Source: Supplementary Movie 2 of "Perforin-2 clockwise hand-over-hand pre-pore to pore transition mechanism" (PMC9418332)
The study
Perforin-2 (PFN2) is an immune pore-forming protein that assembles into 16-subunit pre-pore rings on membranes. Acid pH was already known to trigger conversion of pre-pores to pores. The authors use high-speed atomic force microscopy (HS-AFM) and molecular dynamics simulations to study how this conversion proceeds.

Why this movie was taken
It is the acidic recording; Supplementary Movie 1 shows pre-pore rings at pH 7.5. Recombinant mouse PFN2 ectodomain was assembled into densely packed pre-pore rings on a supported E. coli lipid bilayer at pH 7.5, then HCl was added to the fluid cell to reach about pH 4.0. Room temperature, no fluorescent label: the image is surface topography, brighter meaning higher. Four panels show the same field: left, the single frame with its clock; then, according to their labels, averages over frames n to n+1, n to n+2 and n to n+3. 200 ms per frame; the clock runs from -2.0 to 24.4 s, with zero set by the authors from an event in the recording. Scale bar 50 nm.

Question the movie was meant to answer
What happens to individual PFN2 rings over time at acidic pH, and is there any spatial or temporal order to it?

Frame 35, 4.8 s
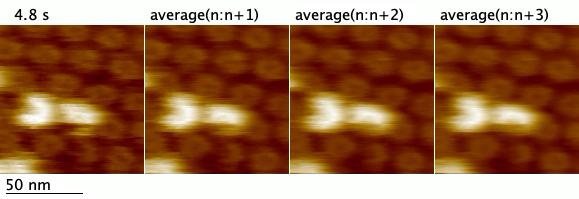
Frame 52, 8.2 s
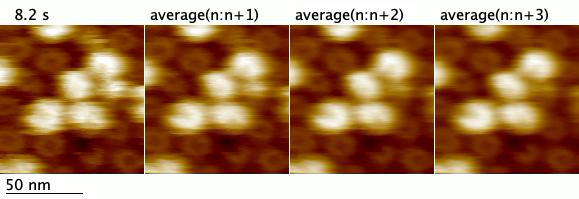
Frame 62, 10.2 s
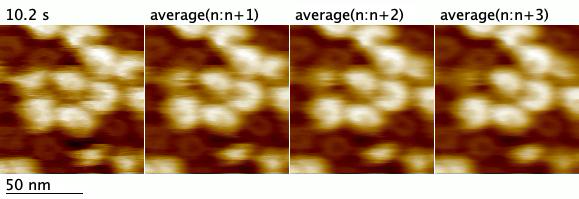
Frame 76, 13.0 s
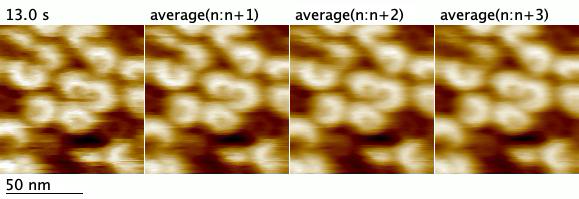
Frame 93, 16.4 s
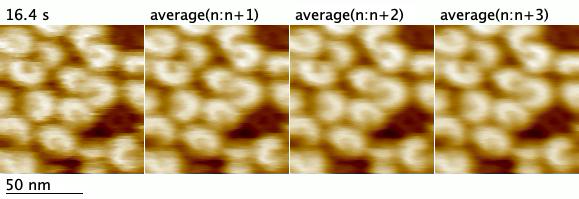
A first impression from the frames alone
The starting point on a ring is often the side facing an already raised neighbour. Frames and notes: the second ring starts on the flank touching the first (about 2.0 s), the in-between ring on the side facing the pair (7.0 s), the upper-left ring on the flank facing the cluster (about 10 s), the ring below on its upper left near the first ring (13.2 s), and the late ring on its upper rim under the cluster (19.4 s). The notes judged contact mainly from timing, where it looks weak because some touching rings wait long. Inference: contact may bias where a ring opens more than when, for example by strain on one interface as a neighbour swings or widens. In a filling lattice many sides face raised rings by chance, so this needs a proper null.

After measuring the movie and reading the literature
No clear bias of ring starts toward neighbours
In one recording, 6 of 12 perforin-2 rings began changing within 30 degrees of an already changed neighbour, when chance predicts about 6, so a neighbour effect is not shown, though the sample is too small to exclude a weak one.

Perforin-2 rings on a membrane become taller pores after acidification. The first reader proposed that a ring tends to start on the side touching a ring that has already changed. That would be communication between rings, beyond the known clockwise spread within one.

Two limits come first. There is no second acidic movie, so repetition cannot be tested; the pH 7.5 movie contains no start in 21 viewed frames. And the result depends on one object, described below.

I registered the single-frame panel, drew angular height kymographs, inspected onsets and measured where new height first appeared. The five named events are real. Three of the five start within 30 degrees of a raised neighbour, where chance predicts 2.9. The upper-left and late rings start 31-42 degrees away, no closer than chance.

Over all 12 measurable rings with a raised neighbour, 6 start within 30 degrees, 5.8 expected. The mean smallest angle is 46 degrees against 48 for random directions (p about 0.4), and 38 one frame later (p about 0.2). Shuffling which neighbours count as raised gives p 0.33 and 0.21. The lower-right ring starts almost opposite its only raised neighbour in view, and two in-view rings start with none.

One measurement goes the other way. The lower-middle object, an arc already open, rose for good at frame 58 on its far side, but had flashed at frames 36-37 on the side facing its raised neighbour before dropping again. Scored at that flash, 7 of 12 starts are within 30 degrees, the mean falls to 33 and then 30 degrees, and p becomes 0.064 and 0.035. Small shifts of the hand-placed centres return a median p of 0.13-0.14. Leaving the arc out gives 0.20 and 0.09; leaving out the second ring too, whose start joins a horizontal tip streak from the first, gives 0.45 and 0.25. The hint therefore rests on two objects, both open to tip effects (inference).

Power is 78% if 70% of starts face a neighbour but 26% if 30% do, so a weak bias stays open. No fixed image direction and no neighbour effect on timing was detected. What was seen is where height first rises; that this marks the break, and any strain mechanism, is untested.

The paper says break location 'appeared to be random with no discernable pattern' and told a reviewer the same, without a neighbour test; none of its seven figures shows one. My counts fit that statement. The finding as written is not supported; settling it needs many more rings, several acidic recordings and lower tip force.

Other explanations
1) Weak or moderate real contact bias. For: arc flash at f36; p 0.035-0.065 with it; means often below chance. Against: p 0.45 and 0.25 once the arc and the second ring are left out; jitter median p 0.13-0.14; f60 counterexample. Likelihood 0.2. Mechanism untested.
2) Tip effect making a facing flank look or become early: horizontal streaks join the second ring to the first, and the arc's flash-then-loss (f36-37) could be tip disturbance. Masking pixels bright before onset moves the f51 start from 2 to 19 deg. As source of the remaining hint: likelihood 0.15; it needs reduced-force recordings, which are not available.
3) Fixed image direction: 7 of 14 starts at 69-115 deg, but Rayleigh R=0.27, p about 0.36. Not shown.
4) Contact sets timing: neighbour pairs differ by 33.4 frames, shuffled 33.3, p 0.50; isolated starts 5, shuffled 4.4 (includes edge rings with incomplete neighbours). Not shown.

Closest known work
Nearest: PMC9418332 (opened, source): same recording, says break sites are random; what is left is only an explicit neighbour-angle test, n=12, without a clear effect.
PMC9884259 (opened, passages; streptolysin O HS-AFM): spread along one oligomer from a cut end, and triggering by excess tip force; passages read concern adjacent subunits, not neighbouring rings.
PMC6989145 (opened, passages; perforin-2): hexagonal packing and proposed opening between subunits; no start-site statistics seen.
PMC9713709 (opened, passages; perforin-2 cryo-EM): cracking and twisting at one point; no neighbour effect seen.
PMC4714976 (opened, passages; perfringolysin O): compression by the tip drives conversion of single complexes.
Five searches showed no title or opening reporting neighbour-directed initiation.

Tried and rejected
Upsampled phase correlation failed and was replaced by integer cross-correlation. Automatic ring centres hit their bounds and were replaced by centres read from pre-onset averages, then jittered; a check angles were not used. Final arc gaps as start markers were not used because arcs deform. A first brightness check of Movie 1 included the white margin and was redone. My first hand-in called the lower-middle arc a clear counterexample; its f36 flash faces the raised neighbour, so that claim is withdrawn.

